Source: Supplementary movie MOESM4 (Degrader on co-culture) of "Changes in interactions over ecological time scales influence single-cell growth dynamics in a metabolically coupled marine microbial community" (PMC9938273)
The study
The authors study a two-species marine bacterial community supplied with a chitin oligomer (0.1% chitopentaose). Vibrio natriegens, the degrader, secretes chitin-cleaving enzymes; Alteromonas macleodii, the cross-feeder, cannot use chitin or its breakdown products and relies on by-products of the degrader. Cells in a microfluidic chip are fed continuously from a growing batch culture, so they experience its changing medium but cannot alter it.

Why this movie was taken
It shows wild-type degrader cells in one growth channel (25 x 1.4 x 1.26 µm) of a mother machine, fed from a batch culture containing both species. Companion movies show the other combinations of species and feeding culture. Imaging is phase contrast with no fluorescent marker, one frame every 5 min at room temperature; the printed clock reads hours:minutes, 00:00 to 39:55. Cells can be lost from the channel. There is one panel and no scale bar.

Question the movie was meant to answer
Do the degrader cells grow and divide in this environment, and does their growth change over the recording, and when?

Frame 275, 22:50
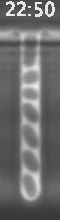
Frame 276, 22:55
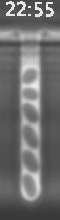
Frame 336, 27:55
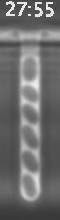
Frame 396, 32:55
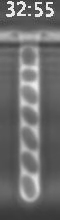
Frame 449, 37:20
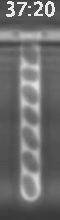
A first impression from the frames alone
Loss of one outer cell is followed by regrowth only in the next one or two cells. Seen: the short cell exposed at 22:55 had been nearly static since 20:30. It lengthens by about a fifth by 26:15 at steady tilt, straightens, and divides by 32:35. The second cell gains less, partly by turning, and the four deepest do not measurably change. Inference: a growth zone about two cells deep moves with the front of the column, as expected if outer cells consume a scarce sugar or oxygen before it diffuses inward. Release of contact, removal of an inhibitor, or a coincidental recovery of the feed could look the same. The weaker repeat after 37:25 is confounded by turning. If general, single-cell growth in this device late in the culture would report position in the channel as well as the medium.

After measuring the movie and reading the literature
Late growth confined to cells nearest the medium
In one channel of six remaining bacteria, only the two nearest the mouth grew again late in the recording while the four deeper ones stayed arrested; the paper already reports that growth depends on position, and whether losing the outer cell or a passing change in the medium set off this growth could not be tested.

First, what could not be tested: whether loss of the outer cell caused the regrowth. That needs degrader channels on co-culture without a loss at the same time, and only this one movie exists. The cause below is inference.

What is seen is solid, in one channel. After the outermost Vibrio natriegens is swept out at 22:55, two of the six remaining cells grow and four do not. The newly exposed cell (A) divides at 32:35. The second (B) gains 44% in area; this is growth and not turning, since its area did not change on rotation and area is conserved at division. A's jump in the very frame of the loss is an artefact.

Timing does not fit exposure alone. A grows slowly for about two and a half hours, then at 0.14 per hour, then nearly stops at about 29.2 h although it is still outermost; B stops soon after. B's start falls just before or just after the loss depending on the measure. A temporary change in the medium would give this. Cross-feeders fed by co-culture surge at 23-28 h in two of four replicates and in MOESM2. But this is another species, two replicates lack it, no shared culture is shown, and Fig. 3's legend says degraders on co-culture have no secondary growth phase.

Other losses cut both ways. In this movie the newly exposed cell was faster after four of four measurable losses, which favours the first reader, although such a cell also moves toward the mouth, where growth is faster and area is overestimated. The second cell clearly rose in one of five. In the mono-culture movie ten losses were scored, mostly without a usable pair for the exposed cell; the two in an arrested column gave no response, one at frame 248 gave a graded rise, and one at 391 a column-wide burst. I therefore hold a medium change (45%) only slightly above release from shading (38%); both may act.

The confinement of growth to the mouth is ordinary here. It was present before the loss, and the source paper's supplement reports and explains it: degraders, not cross-feeders, grow faster nearer the main channel, attributed to uptake against diffusion of a scarce nutrient. Nutrient shielding is also described for E. coli (PMC5938360). Figures S6, S12, S13 and 7 were not seen as images.

Verdict: confirmed observation, published gradient, untested trigger. The authors' 49 co-culture degrader channels could settle it by aligning growth to each loss, with time-matched channels lacking one.

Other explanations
- Loss of the outer cell relieves shading (first reader). About 38%. For: order of events; next cell faster in 4 of 4 measurable losses in this movie; near-arrest of A's inner daughter at 420-449 while a cell sat at the mouth. Against: 2.5 h lag at 276 but little lag at 450; stop at 29 h with A outermost; second cell rose clearly in only 1 of 5; 0 of 2 arrested-column losses in MOESM5. The next cell also moves toward the mouth, where growth is faster and area is overestimated, so 4 of 4 is confounded. Both causes may act together.
- Release of mechanical contact. About 12%. For: A was held transverse, and jumped and turned on release. Against: B grew between neighbours; C-F did not respond; A stopped when free to move.
- Inhibitor removal or oxygen. About 4%; inseparable from substrate here. PDMS passes oxygen (established knowledge).
- Segmentation, focus or turning only. About 1%. Against: +44% in B with area conserved at division, and A's division.

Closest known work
- PMC9938273 (source; opened in part, supplement text in full): nearest. Same organism, device, gradient and proposed cause; nothing in what I read aligns growth to outer-cell loss.
- PMC5938360 (passages opened): E. coli mother machine; "nutrient shielding" by cells nearer the entrance, 1D reaction-diffusion model, mechanical stress limiting in long channels. Differs in species and rich feed; no loss event in the passages read.
- PMC6624017 and PMC6792450 (search openings only): gradients and growth in yeast monolayers and in bacterial aggregates.
Left as new: only the suggestion that loss of one outer cell reawakens the next, which is untested. Searches for it returned nothing on the point.

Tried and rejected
- B's gain as mere turning: rejected by area conservation across rotation and division.
- A's rise from frame 275 to 276 as growth: rejected, a one-frame jump of 14%.
- My first statement that growth after losses in MOESM5 was "column-wide or absent": withdrawn; 248 is graded, and several slopes come from division or tracking errors (e.g. -0.61/h).
- Loss at 233 as evidence of arrest after a loss: weak, because the newly outermost cell could not be measured afterwards.
- Outermost cell before the loss: not measured, hidden by the dark line at the mouth.
- Matching the movie to a replicate: only suggestive.

